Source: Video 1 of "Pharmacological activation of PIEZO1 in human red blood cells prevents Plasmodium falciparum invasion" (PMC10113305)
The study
The authors treat human red blood cells in vitro with chemical activators of the mechanosensitive cation channel PIEZO1 (Yoda1, Jedi2) and test how this affects the cells and their infection by the malaria parasite Plasmodium falciparum.

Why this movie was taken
It belongs to a set following red cell shape when Yoda1 or only its solvent is added. Here the solvent, DMSO, is added without Yoda1. Uninfected donor red cells sit in a poly-L-lysine-coated slide chamber in RPMI/albumax medium. Single-panel brightfield, no fluorescent marker, 63× objective, chamber set at 37 °C and 5% CO2. One image about every 10 s; the printed clock runs from -9 to 1200 s, with time 0 defined as the addition of DMSO in complete medium. Scale bar 10 µm.

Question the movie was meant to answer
What happens to red blood cell shape, if anything, over 20 min when medium containing DMSO vehicle is added?

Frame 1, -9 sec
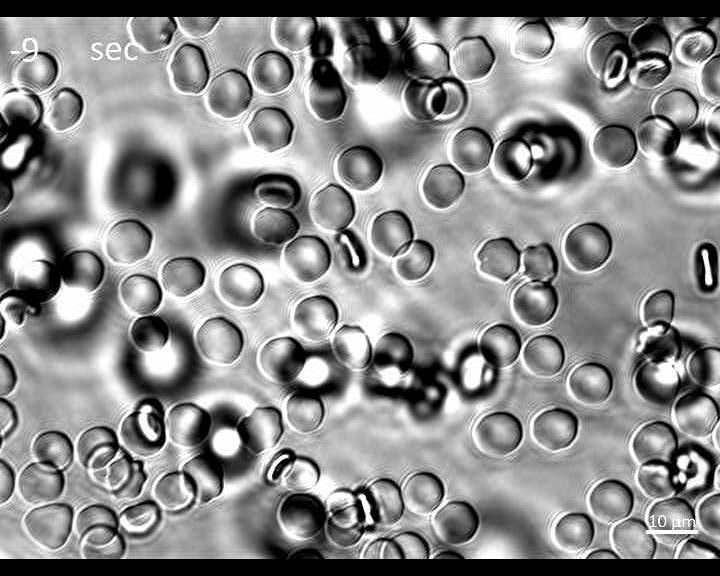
These are mature human red cells, with no nucleus or organelles: a haemoglobin-filled bag whose membrane is pinned to an elastic spectrin–actin skeleton. Excess surface area relative to volume lets the cell rest as a biconcave disc and deform in flow, so its shape sensitively reports volume and the balance between the membrane leaflets. Normally the calcium pump keeps cytosolic Ca2+ very low. PIEZO1 opening lets Ca2+ in, and from other work this activates the Gardos K+ channel, so KCl and water leave and cells can shrink and crenate into echinocytes. Here only DMSO in medium will be added, testing whether solvent, mixing, or time on polylysine changes shape without a PIEZO1 agonist.

Nine seconds before addition, the population is mainly discoid: most settled cells lie flat with smooth, nearly round outlines roughly 8–9 µm across, while a few standing on edge reveal the thin disc profile. Some are oval or angular, and a touching pair away from the crowded clusters has a notched, scalloped margin, so a minority is already irregular at baseline, perhaps from storage, handling or adhesion to polylysine. Other cells sit above the focal plane, probably not yet settled, and their shape cannot be judged.

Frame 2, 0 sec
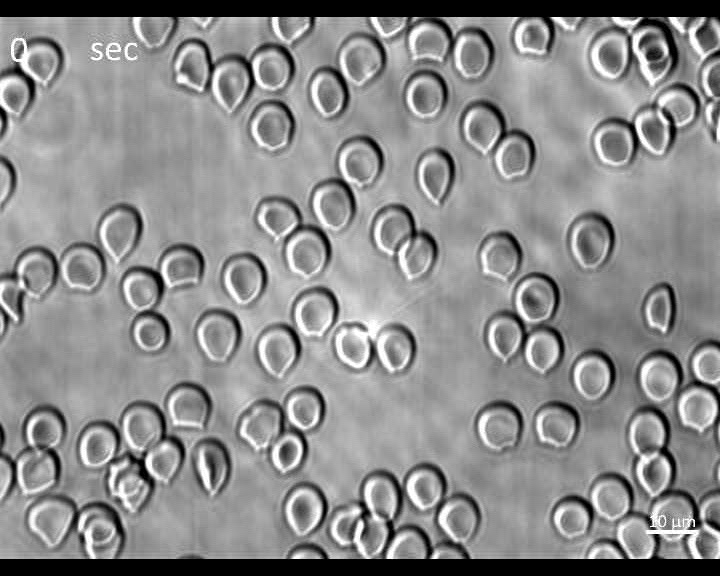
Fluid flow from the DMSO addition is probably pulling on the attached red cells. Within about 9 s, many flat discs have become teardrops or domes with one straight edge, and nearly all their points or flat edges face the same way. That shared direction fits shear better than volume loss or solvent acting on the membrane, neither of which would align cells.

The pointed ends stay nearly in place while the rounded bodies shift away from them, so polylysine probably holds each cell at its upstream edge while drag stretches the skeleton and membrane downstream. A point contact would give a teardrop and a broader one a flat base; a few cells remain almost round.

Unsettled cells, edge-on discs and one of the notched pair are gone, probably washed away. Shear could itself briefly open PIEZO1, but this frame cannot show that. If the deformation is elastic, the cells should round up when flow stops.

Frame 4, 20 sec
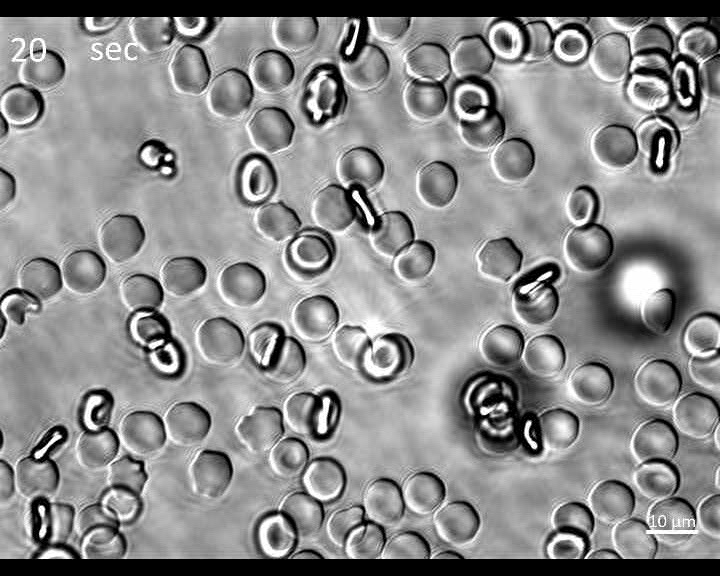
The stretched red cells have recoiled now that the flow has stopped, which supports the shear explanation. Most teardrops and flat-based domes were already nearly round by 10 s, with faint second outlines on their downstream side and streaks of passing material, so flow was still present or just ending. By 20 s freely suspended cells are sharp rather than streaked. Recovery within seconds, with the attachment sites kept, is what an intact spectrin network storing elastic energy should give; a change in volume or leaflet balance would probably not reverse so fast.

A few attached cells did not become smooth: one is now polygonal and scalloped, and other angular or notched cells persist, perhaps because adhesion points pin their rims. One half-moon cell also stays misshapen.

The tilted discs, edge-on rods, clump and knobbly cells are new arrivals, probably carried in from elsewhere in the chamber. Their shapes have no baseline here and should not be counted as a DMSO response.

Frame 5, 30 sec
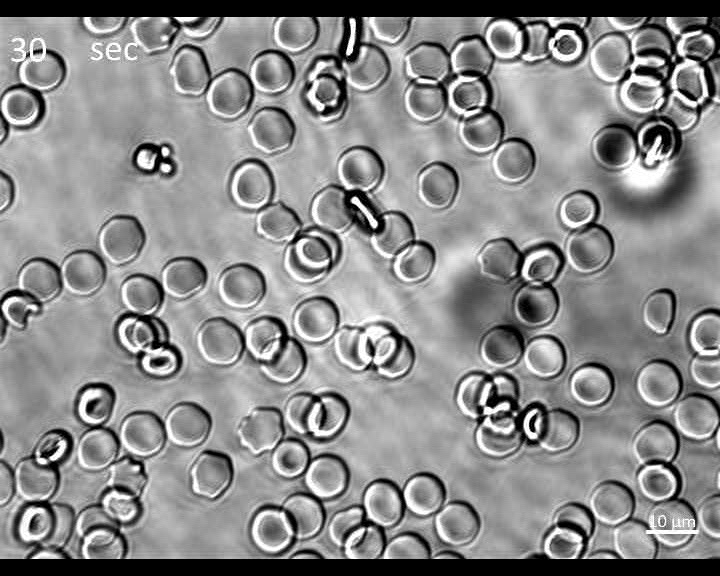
The newly arrived red cells are now settling, and many have tipped from edge-on to flat within 10 s. Dense with haemoglobin, they sink, and once a rim touches, gravity and the attraction of polylysine for the negatively charged, sialic-acid-rich surface probably pull the rest of the disc down. Several rods have opened into smooth round or oval outlines, some lying partly over attached neighbours, and the clump has begun to spread into separate discs. Those rods were therefore mostly ordinary discs seen side-on. Two cells still stand on edge, and the knobbly one remains irregular.

The cells already attached barely change: round ones stay round, with no general shrinkage or crenation. The half-moon and scalloped cells keep their shapes, so the fast elastic recoil seems finished; adhesion or a lasting membrane deformation could hold these outliers. Small differences in rim sharpness probably reflect focus. Thirty seconds is too short to exclude a slower solvent effect.

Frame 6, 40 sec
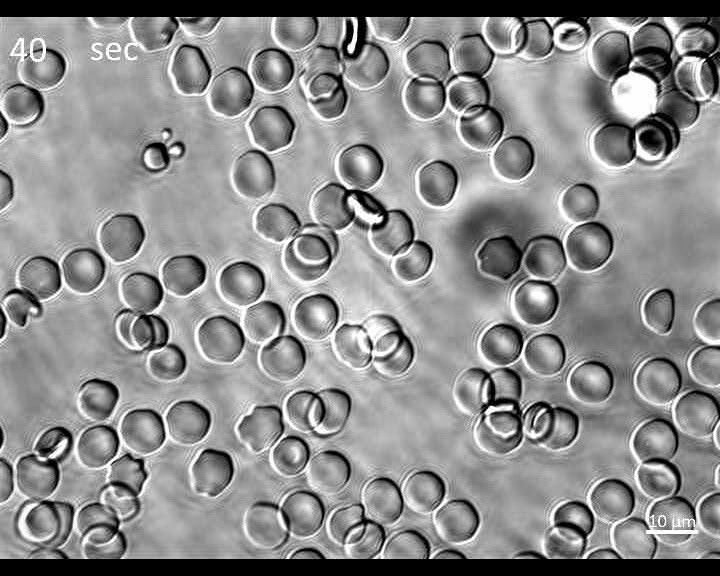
The newly arrived red cells are completing their settling. Several that looked small and thick-rimmed at 30 s now lie as flat, thin-edged discs, mostly close to their neighbours' size. The knotted body in the upper cluster has opened into one broad cell lying partly over an attached disc, but its margin is lobed rather than smooth, and a second arrival, on top of a lower-cluster disc, also has a wavy edge. These two probably came down already irregular, although tilt could add to it. One edge-on cell in the central chain is tipping, while another still stands upright. Gravity and polylysine attraction probably drive the settling, with close neighbours limiting how flat some cells can lie.

Cells attached since before the addition keep their diameter and outline. The half-moon and scalloped cells persist, so their deformities outlast the elastic recoil. Brighter centres in many discs probably reflect a focus shift rather than loss of the dimple.

The small knobbly object now resolves into a body about 5 µm across with two smaller beads, perhaps a red cell fragment with vesicles or platelets. A floating cell is drifting over the upper-right cluster. There is still no population-wide crenation or shrinkage with solvent.

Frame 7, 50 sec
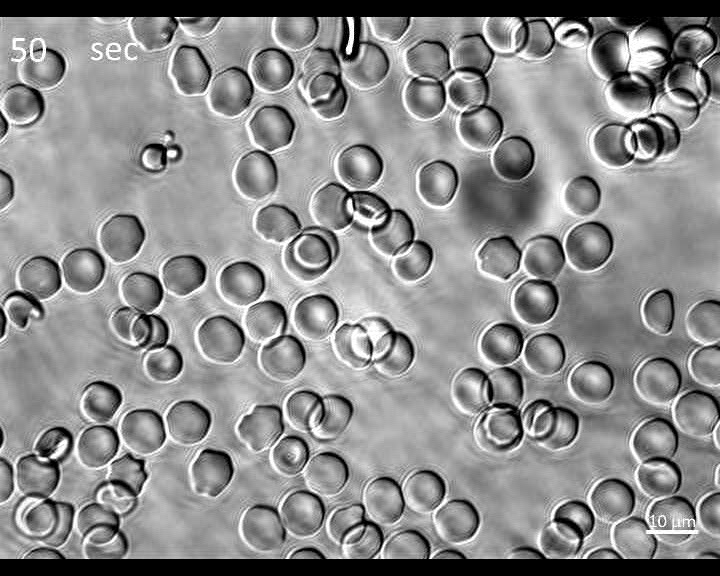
The late-arriving red cells are still settling and finding room among their neighbours. The tilted cell in the central chain has tipped from a bright, thick profile to a flatter oval, and a few overlapping discs have slid slightly across one another. The cell standing on edge near the top has still not toppled. Out-of-focus cells continue to drift above the layer: one has moved off the upper-right cluster, leaving the discs beneath visible.

Another floating cell's shadow has left the scalloped cell, which now looks as pale as its neighbours. Its earlier darkness was therefore optical, not haemoglobin concentrating as the cell lost water. A small round cell nearby has shifted about 1 µm with its outline intact, so its hold on the polylysine is probably weak.

Most attached cells keep their diameter and smooth rim, and the half-moon and scalloped cells keep their deformities. At 50 s, solvent has produced no visible wave of crenation or shrinkage.

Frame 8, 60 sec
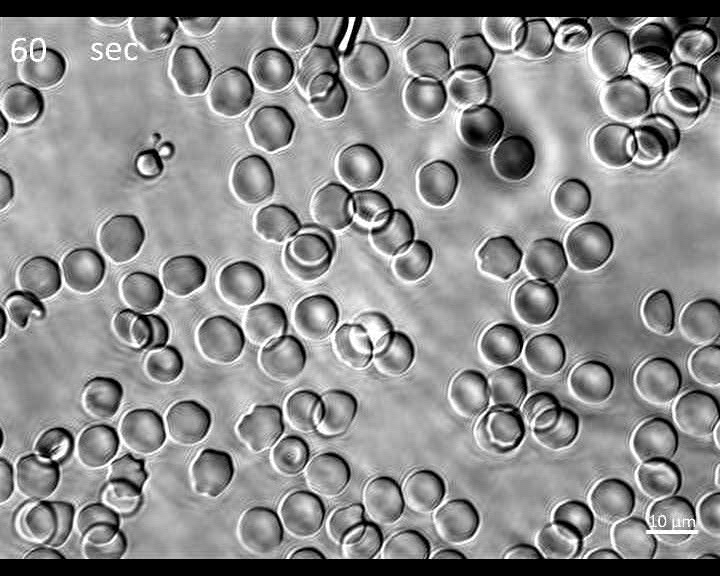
The late arrivals are still flattening and the loosely held red cells are shifting, but the firmly attached population holds its shape. In the central chain, the tilted cell now shows a wider, flatter outline, and a narrow disc overlapping its neighbours in the lower cluster has opened out as its rim comes down. The upright cell near the top has swung and straightened but not toppled, as if held by a small area of rim.

The small round cell has moved almost 2 µm further, still smooth and the same size, which supports weak attachment to polylysine. The suspected fragment has turned, its beads swinging around the larger body, so it is probably tethered loosely and pushed by thermal motion or residual currents.

Two discs have darkened only because a floating cell drifted over them. The scalloped cell keeps its margin; the half-moon's straight side may bow slightly, too little to call recovery. One minute of solvent has still caused no general crenation or shrinkage.

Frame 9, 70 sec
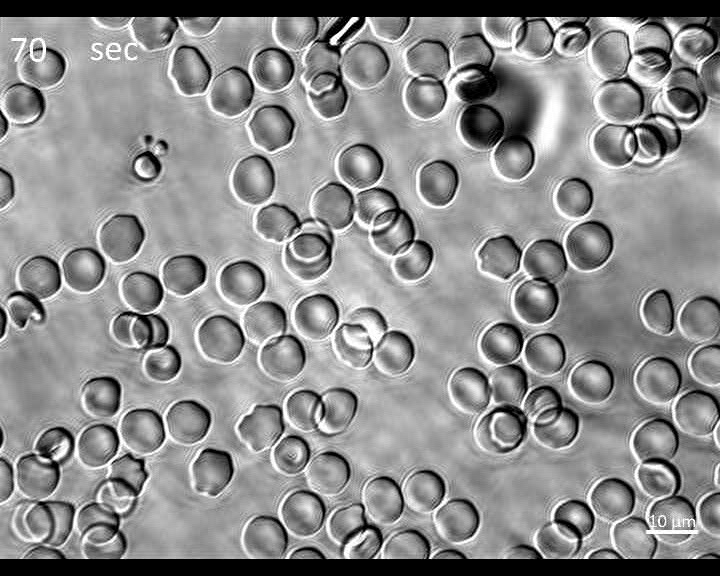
Loosely held red cells keep settling and jostling, while firmly attached ones hold their form. In the central chain the tilted cell now lies nearly flat, and the bright cell in the trio below it has opened into a broader outline. In the lower cluster the disc that opened at 60 s stays open, whereas the wavy-edged cell beside it, lying over an attached disc, looks slightly narrower, so it is probably still rocking on a partial contact. The upright cell near the top has swung further without toppling, which supports a small pivot of rim.

A smooth disc in the upper-right cluster has slid about 1.5 µm against its neighbour without shrinking, whereas the small round cell has moved less than before, perhaps gaining grip. One darkened disc is pale again now that the floating cell has drifted on, confirming an optical shadow.

The scalloped and half-moon cells keep their shapes, and solvent still causes no general crenation or shrinkage.

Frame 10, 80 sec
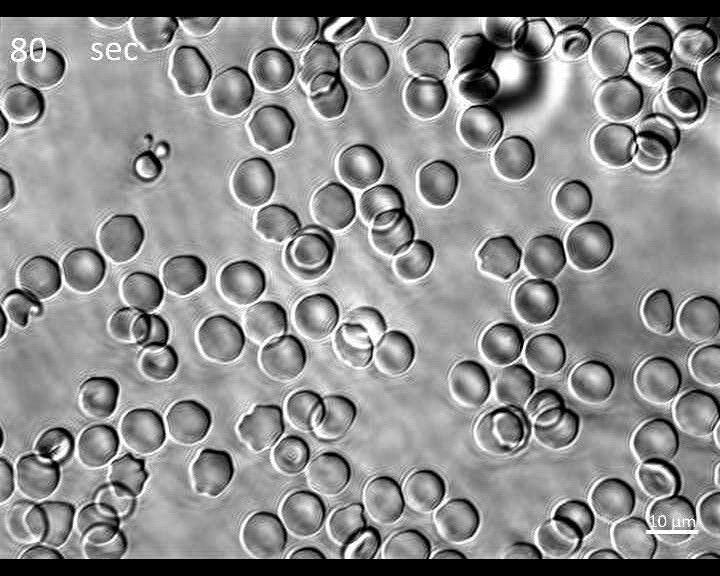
Settling is giving way to sliding, as loosely held red cells find positions among their neighbours. In the central chain, an offset upper disc has moved almost concentrically over the larger cell beneath it, and in the upper-right cluster a disc has slid about 2 µm further across its neighbour, keeping its size. These upper cells probably rest partly on other cells rather than on polylysine, so weak residual flow or thermal motion can move them. The disc beside the scalloped cell has slipped slightly off the one below, so even some cells in contact groups are not firmly anchored.

The upright cell near the top now shows a broader face and may be starting to tip. The small round cell has crept only about 0.5 µm, in line with its gaining grip.

The scalloped and half-moon cells are unchanged, and the smooth cells neither crenate nor visibly shrink. So far the solvent control shows movement without a population-wide shape change.

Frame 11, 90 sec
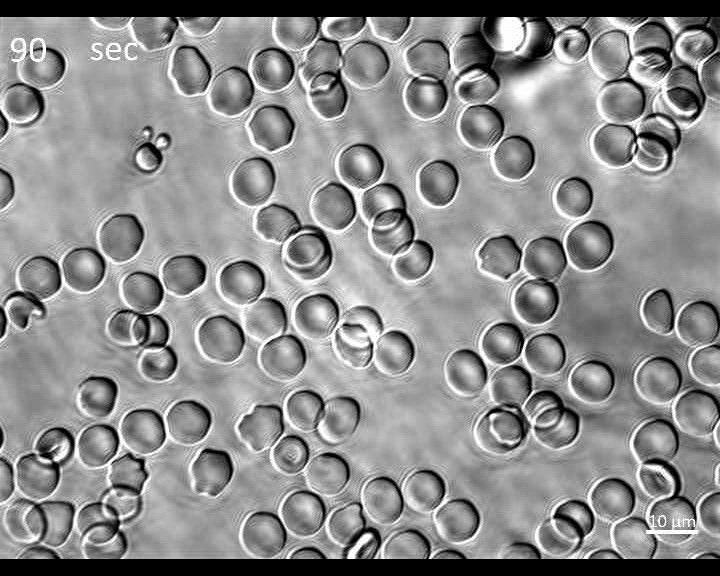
The late-arriving red cells are still settling and shuffling, with no sign of a solvent-driven shape change. The upright cell near the top has now tipped, its bright, striped profile giving way to a smooth, broad face, so its rim pivot finally yielded. A small cell near the upper cluster has lost its inner ring, probably also by levelling out. A disc still on edge at the bottom looks narrower than before, so rocking continues.

Grip remains uneven: a smooth disc left of the lower cluster slid about 2 µm without shrinking, and one of an overlapping pair is separating from its neighbour. A folded cell at the left edge shows a clearer hook-shaped notch, perhaps from turning rather than new bending.

The floating cell has drifted off a darkened disc, which proves to be tilted with a bright rim. The scalloped and half-moon cells are unchanged, and there is no general crenation or shrinkage at 90 s.

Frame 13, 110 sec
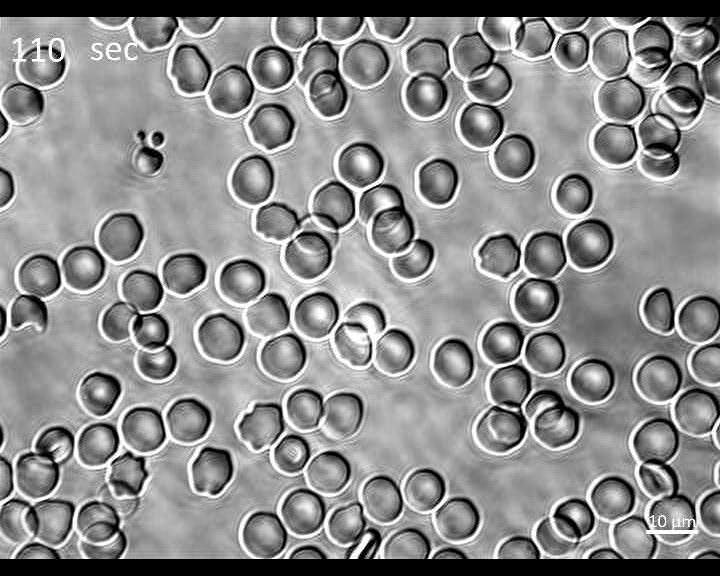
The loosely held red cells are still sliding apart and turning over, while firmly attached ones keep their size and outline. The upper disc that had settled almost concentrically on the central chain's lower-left cell slipped about 3 µm toward the chain in 20 s, so it was resting on that cell without being bound to it. The smooth disc left of the lower cluster moved another 3 µm, slower in the second half, perhaps as polylysine takes hold.

The folded cell at the left edge changed abruptly after 100 s from a hook to a dome with a notch below. Turning probably explains this, though partial unfolding is possible. The floating material at the top has drifted away, uncovering angular cells.

A slight refocus has darkened rims and inverted the fragment's bright beads, so the sharper scallops on a cell beside the chain may not be new crenation. The scalloped and half-moon cells persist, with no population-wide shrinkage or crenation.

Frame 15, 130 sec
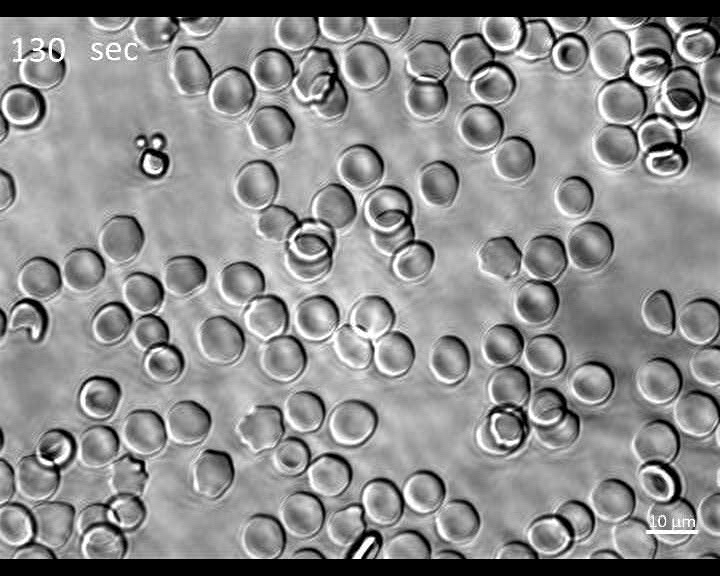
The loosely held red cells are still sliding off one another and flattening, while firmly attached cells keep their diameter. In the overlapping pair right of the heavily scalloped cell, one disc slid clear by about 2 µm and then lay rounder and wider, probably because it was freed from its neighbour's rim. Two discs in the left-hand trio also drew about 1.5 µm away from the third, keeping their smooth outlines. The central chain's upper disc has rocked part of the way back over the cell beneath it, as a cell resting there without binding would.

The folded cell at the left edge is a hook again, so I now doubt that it partly unfolded; turning or focus explains its changes better.

The focus has shifted again, softening the scallops beside the central chain, which supports the view that their sharpening was optical. It also thickens the wavy margins of two late arrivals, one in the upper cluster and one over a lower-cluster disc. Both have looked lobed since they came into view, between 20 and 40 s, so they probably arrived irregular, although tilt exaggerates it. The half-moon persists, and there is no population-wide crenation or shrinkage.

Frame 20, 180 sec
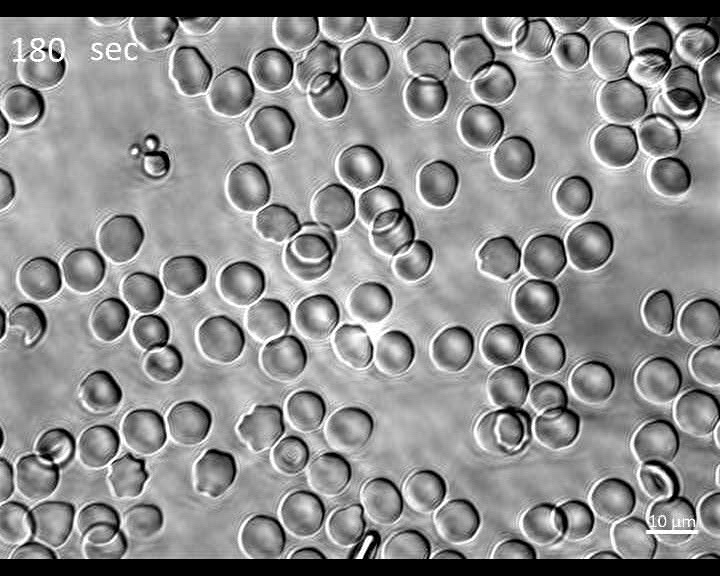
The loosely held red cells are still separating and settling flat. In the upper-right cluster, a bright-rimmed tilted cell dropped clear of its neighbours by about 150 s and now lies as a smooth disc. The upper disc of the central trio slid about 3 µm off the other two. It kept its size and uncovered an attached cell with a flattened side that was already misshapen before and just after the addition, so neither the late arrival nor slow solvent action made it. An oval cell nearby became round only in the last 10 s, probably by levelling out.

The crinkled cell in the upper cluster shows fainter folds at the end, but a refocus thinned all rims at that moment and its corners remain, so it has probably not smoothed. The one over the lower-cluster disc stays wavy.

Several cells already angular now look more scalloped. One star-shaped cell is fully exposed after a neighbour slid off it, but its points were already visible at 20 s. Because the refocus sharpened rims, slow crenation of this minority remains possible but unproven. The half-moon persists, and most cells stay smooth and full-sized after three minutes of solvent.

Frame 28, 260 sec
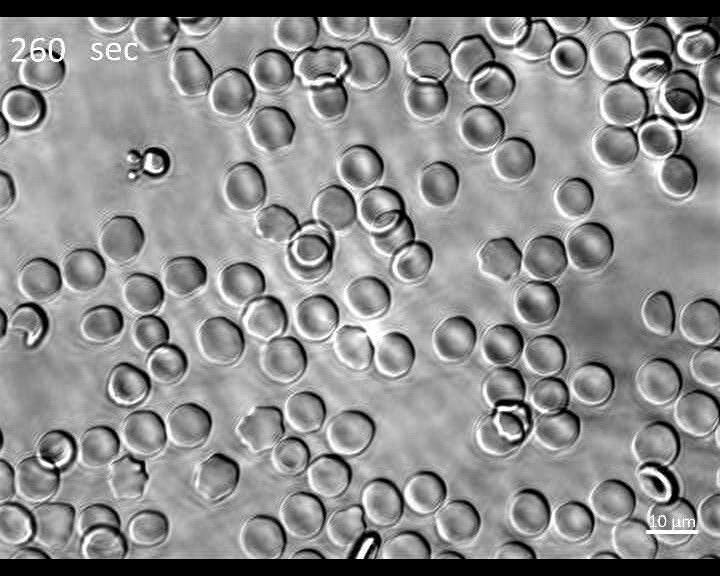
The smooth discs are still only sliding and levelling, but two loosely held late arrivals keep truly irregular outlines. The one over the lower-cluster disc rocked outward across its neighbours and back, yet kept a lobed margin of several blunt projections throughout, so tilt alone is unlikely. In the upper cluster, the crinkled cell's lobes grew bolder again as it turned, with little change of focus after 190 s; it is probably a lasting echinocyte-like cell whose visibility varies with tilt. Both were lobed when they settled, and neither was seen before the addition, so solvent cannot be blamed.

The star-shaped cells have gained no projections. One attached cell in the lower left is changing, though: a barrel with a notched base at 180 s, it is becoming a hexagon. Slow crenation or a shift in where polylysine pins its rim could do this. A cell on the left slid about 5 µm, mostly by 220 s, then stalled against a neighbour. A lower-right pair separated only in the last 10 s, exposing smooth, full-sized outlines.

The half-moon and hook persist. After more than four minutes, most cells remain smooth and unshrunken.

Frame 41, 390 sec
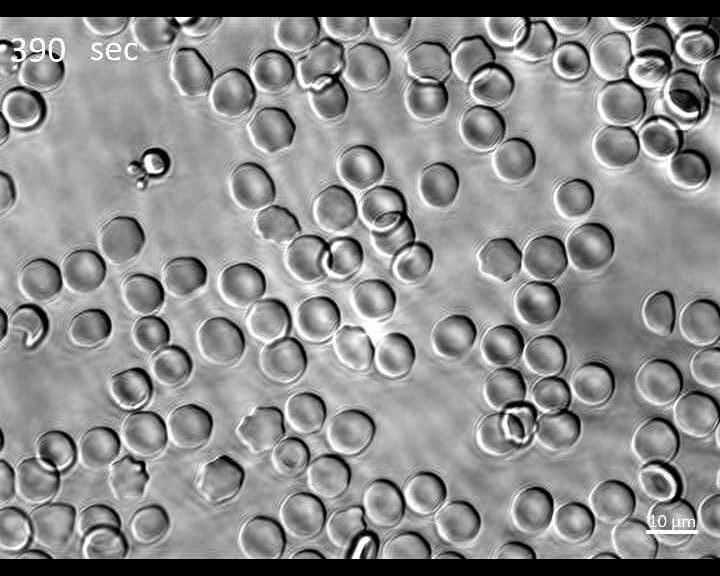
The late-arriving red cells are still coming off one another and levelling out. In the central chain, the upper disc slid about 6 µm off the cell beneath it, fastest between 300 and 330 s, and now overlaps only its edge. Both discs kept smooth rims, so the upper one was probably resting on its neighbour without binding it. At lower right, a steeply tilted cell has opened from a narrow slit to a broad ring.

Below the left-hand group, a thick-rimmed cell carries a straight upper margin with a corner, sharp from about 300 s. It had a flat side and corner facing another way by 150 s, so it has probably turned rather than deformed; there is no sign of spicules.

The crinkled cell in the upper cluster turned late and now looks angular, while its lower-cluster counterpart rocked into a narrower profile with fainter lobes, as tilt would give. The attached cell in the lower left completed its change into a sharp-cornered hexagon by about 340 s with little change of focus, so this is probably a real, slow reshaping of one cell, by mild crenation or by altered adhesion. Its smooth neighbours did not follow. The half-moon and hook persist, and at six and a half minutes there is still no population-wide shrinkage or crenation.

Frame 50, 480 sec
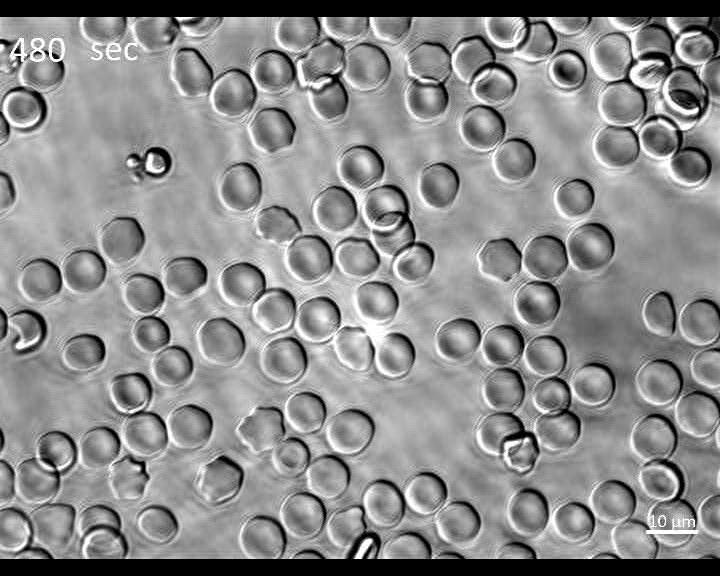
Loosely resting red cells are still slipping off their neighbours, and this now gives the clearest view yet of the irregular cell on the lower cluster. It slid about 5 µm outward, mostly after 430 s, and beyond most of the overlap it is compact and thick-rimmed with blunt corners. That supports a real deformity, as its lobed edge since settling suggested. It is still a late arrival without a baseline, and this could be a crumpled or echinocyte-like cell rather than a solvent effect.

The central chain's upper disc separated from its neighbour after 450 s and now has a broader outline, as expected when a tilted cell settles onto polylysine. In the left part of the chain, a pale, loosely held cell showed a dented margin while moving between neighbours, then partly smoothed out, consistent with elastic recovery or levelling; its outline stays faintly polygonal. A left-hand oval cell slid about 5 µm, mostly by 430 s, without shrinking.

The half-moon, hook, hexagonal and scalloped cells persist. After eight minutes, there is still no population-wide crenation or shrinkage.

